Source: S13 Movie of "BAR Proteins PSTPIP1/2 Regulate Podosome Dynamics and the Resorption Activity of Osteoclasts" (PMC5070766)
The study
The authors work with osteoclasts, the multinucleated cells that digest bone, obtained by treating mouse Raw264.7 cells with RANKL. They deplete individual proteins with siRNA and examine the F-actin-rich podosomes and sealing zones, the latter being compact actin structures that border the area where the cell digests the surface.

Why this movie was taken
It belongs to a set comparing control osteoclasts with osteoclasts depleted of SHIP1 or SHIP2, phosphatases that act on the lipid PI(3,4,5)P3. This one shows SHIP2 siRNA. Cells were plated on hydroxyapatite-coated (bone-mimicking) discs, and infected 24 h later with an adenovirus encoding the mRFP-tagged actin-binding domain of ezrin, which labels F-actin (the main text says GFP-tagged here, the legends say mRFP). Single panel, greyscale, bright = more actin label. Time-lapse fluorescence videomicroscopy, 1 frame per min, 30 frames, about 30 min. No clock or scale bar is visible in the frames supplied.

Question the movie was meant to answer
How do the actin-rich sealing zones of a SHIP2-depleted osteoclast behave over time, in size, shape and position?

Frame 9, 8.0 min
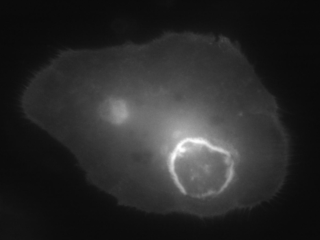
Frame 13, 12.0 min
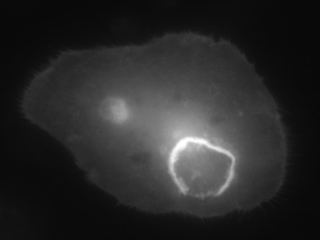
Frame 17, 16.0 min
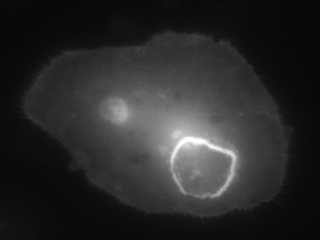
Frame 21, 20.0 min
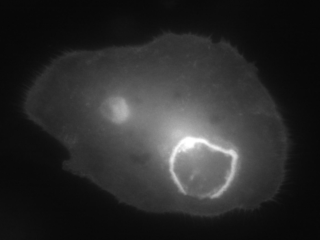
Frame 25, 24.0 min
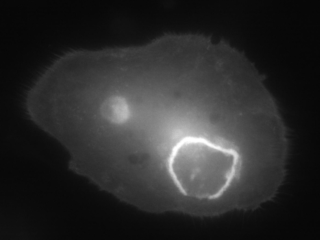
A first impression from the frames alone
One shoulder of a stationary seal repeatedly fires short actin bursts, 6 to 8 min apart. Seen: the inner shoulder broadens or clumps at about 7-8, 12-13, 19-20 and 28 min, and each burst clears in 1-3 min without moving the belt. Inference: a local excitable actin module with a recovery time, perhaps tuned by PI(3,4,5)P3/PI(3,4)P2, could refire at a fixed site. Alternatives are repeated folding of the enclosed membrane, a signal arriving from elsewhere, or chance. Four events at 1 frame per min cannot establish a period, and there may be faster events between frames.

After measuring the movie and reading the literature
A still actin ring keeps flickering inward
In one bone-digesting cell treated to remove SHIP2, the actin ring that seals the cell to its substrate barely moves in half an hour, yet ten brief actin brightenings appear on its inner edge; four fall at one shoulder, which is no more than chance placement would give.

Osteoclasts digest bone inside an actin ring, the sealing zone. In this SHIP2-depleted cell the ring hardly moves for half an hour, as the paper reports. The first reader saw one shoulder fire short actin bursts, 6 to 8 minutes apart, and suggested a local excitable module.

The decisive tests went against that. Of ten inner-face events in this one ring, four are at the shoulder; spinning the events to random angles gives some angle as many recurrences in 17-60% of trials, depending on threshold. Their spacing is at best marginally regular (p 0.05-0.14), reaching 0.02 only if a weak early rise is added afterwards. Phosphoinositides, membrane and control rings could not be tested.

The bursts themselves are real. The shoulder's inner face rises by roughly 10-22% at frames 8-9, 14, 21 and 29, against about 2.5% noise, and falls back within one or two frames. Image drift is under a pixel and the label does not bleach, though the shoulder is near saturation. Larger events occur elsewhere, on the right and lower left, the biggest at +72%. In the large early right-side and left-side events the wall visibly splits.

Fast events are mostly inward, 7.0% against 0.42% of bins, but a faint layer also builds slowly outside the ring late on, and the right corner creeps outward. The belt dims clearly at the peak of only two of ten events, and at none of the four shoulder ones; wall signal summed with its inner strip rises at the shoulder and left side but falls on the right. So actin moving inward from the belt may explain some events and not others.

By eye, one SHIP1-depleted and one PSTPIP1-depleted seal behave similarly, two of five other movies. The SHIP1 trace is only a little above its comparison patches. The three control movies have no long-lived still ring, and one control wall also sheds inner arcs, so nothing can be attributed to SHIP2.

The likeliest reading, at about 55%, is ordinary inner-edge turnover in a nearly arrested seal. Inner-rim podosome loss is published, as are F-actin patches inside the ring and local oscillation in still sealing zones. Membrane folding is a serious rival.

The source paper measures only diameter, which cannot register these events; its 20-minute panel should fall on one, unmarked. The modest lesson is that one seal scored static by diameter is not static at its inner face.

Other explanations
1. Membrane folds or ruffles carrying cortical actin: about 25%. For: folds and F-actin patches lie immediately inside the ring (PMC3605329); net wall gain without belt dimming at the shoulder. Against: belt dims clearly at 2 of 10 peaks and the wall visibly splits. Untested: no membrane marker. 
2. Excitable actin module fixed at the shoulder, tuned by phosphoinositides: about 7%. For: gaps 6, 7, 8 min; net wall gain. Against: 4 of 10 events at one site fits chance (p 0.17-0.60); regularity marginal; the right side also refires. Untested: no lipid probe. 
3. Signal or wave travelling round the inner face: about 5%. For: frames 6-9 go right, top, then shoulder; frames 13-16 converge near 175 deg. Against: shoulder and elsewhere correlate at r = 0.26 (0.36 with one frame delay); 4 of 25 circular shifts match or beat the zero-lag value. 
4. Focus, exposure or saturation artefact: about 3%. Against: drift under 1 px and events local in otherwise sharp frames. 
The remaining 5% is for causes not listed, such as substrate relief under the ring.

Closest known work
Nearest: PMC9255968 (passages opened). Human osteoclasts on bone, wide-field LifeAct for 30 min: cores spatially stable, actin intensity oscillating throughout, locally synchronised islets, periods about 100, 25 and 7 s. Same: a still seal with local actin fluctuation. Differs: within the belt, unperturbed cells, faster. What is left as new: minute-long brightenings just inside the belt, in one depleted cell. 
PMC3230604 (passages opened): podosomes are added outside and lost at the inner rim; expansion can be arrested locally. Same: inner-rim turnover, local arrest. Differs: glass and micropatterns; no repeated bursts at an arrested rim in the passages read. 
PMC3605329 (passages opened): F-actin patches and membrane folds immediately inside the ring. Same place; fixed cells. 
PMC5979552 (passages opened): review proposing self-organised actin waves in sealing-zone formation; about assembly. 
PMC10202956 and PMC13281794 (abstract openings only, not opened): podosome-cluster waves, and mast-cell cortical waves whose period depends on PI(3,4)P2 turnover; other cells or structures.

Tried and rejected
First kymograph failed where the ridge finder fell into the faint bottom gap; redone with a bounded search. Polar kymographs of three S2 seals were too noisy, and that of the S12 seal invalid because the ring is not star-shaped; patch traces and image sheets used instead. Fixed-site preference: not above chance at four thresholds. Periodicity: marginal at best. Coupling of the shoulder to the rest of the ring: not significant. Belt-to-inner transfer as a general rule: rejected, clear dimming at 2 of 10 event peaks and at none of the 4 shoulder ones. Strictly inward-only activity: rejected, slow outer broadening in late frames. Matched control: not possible.

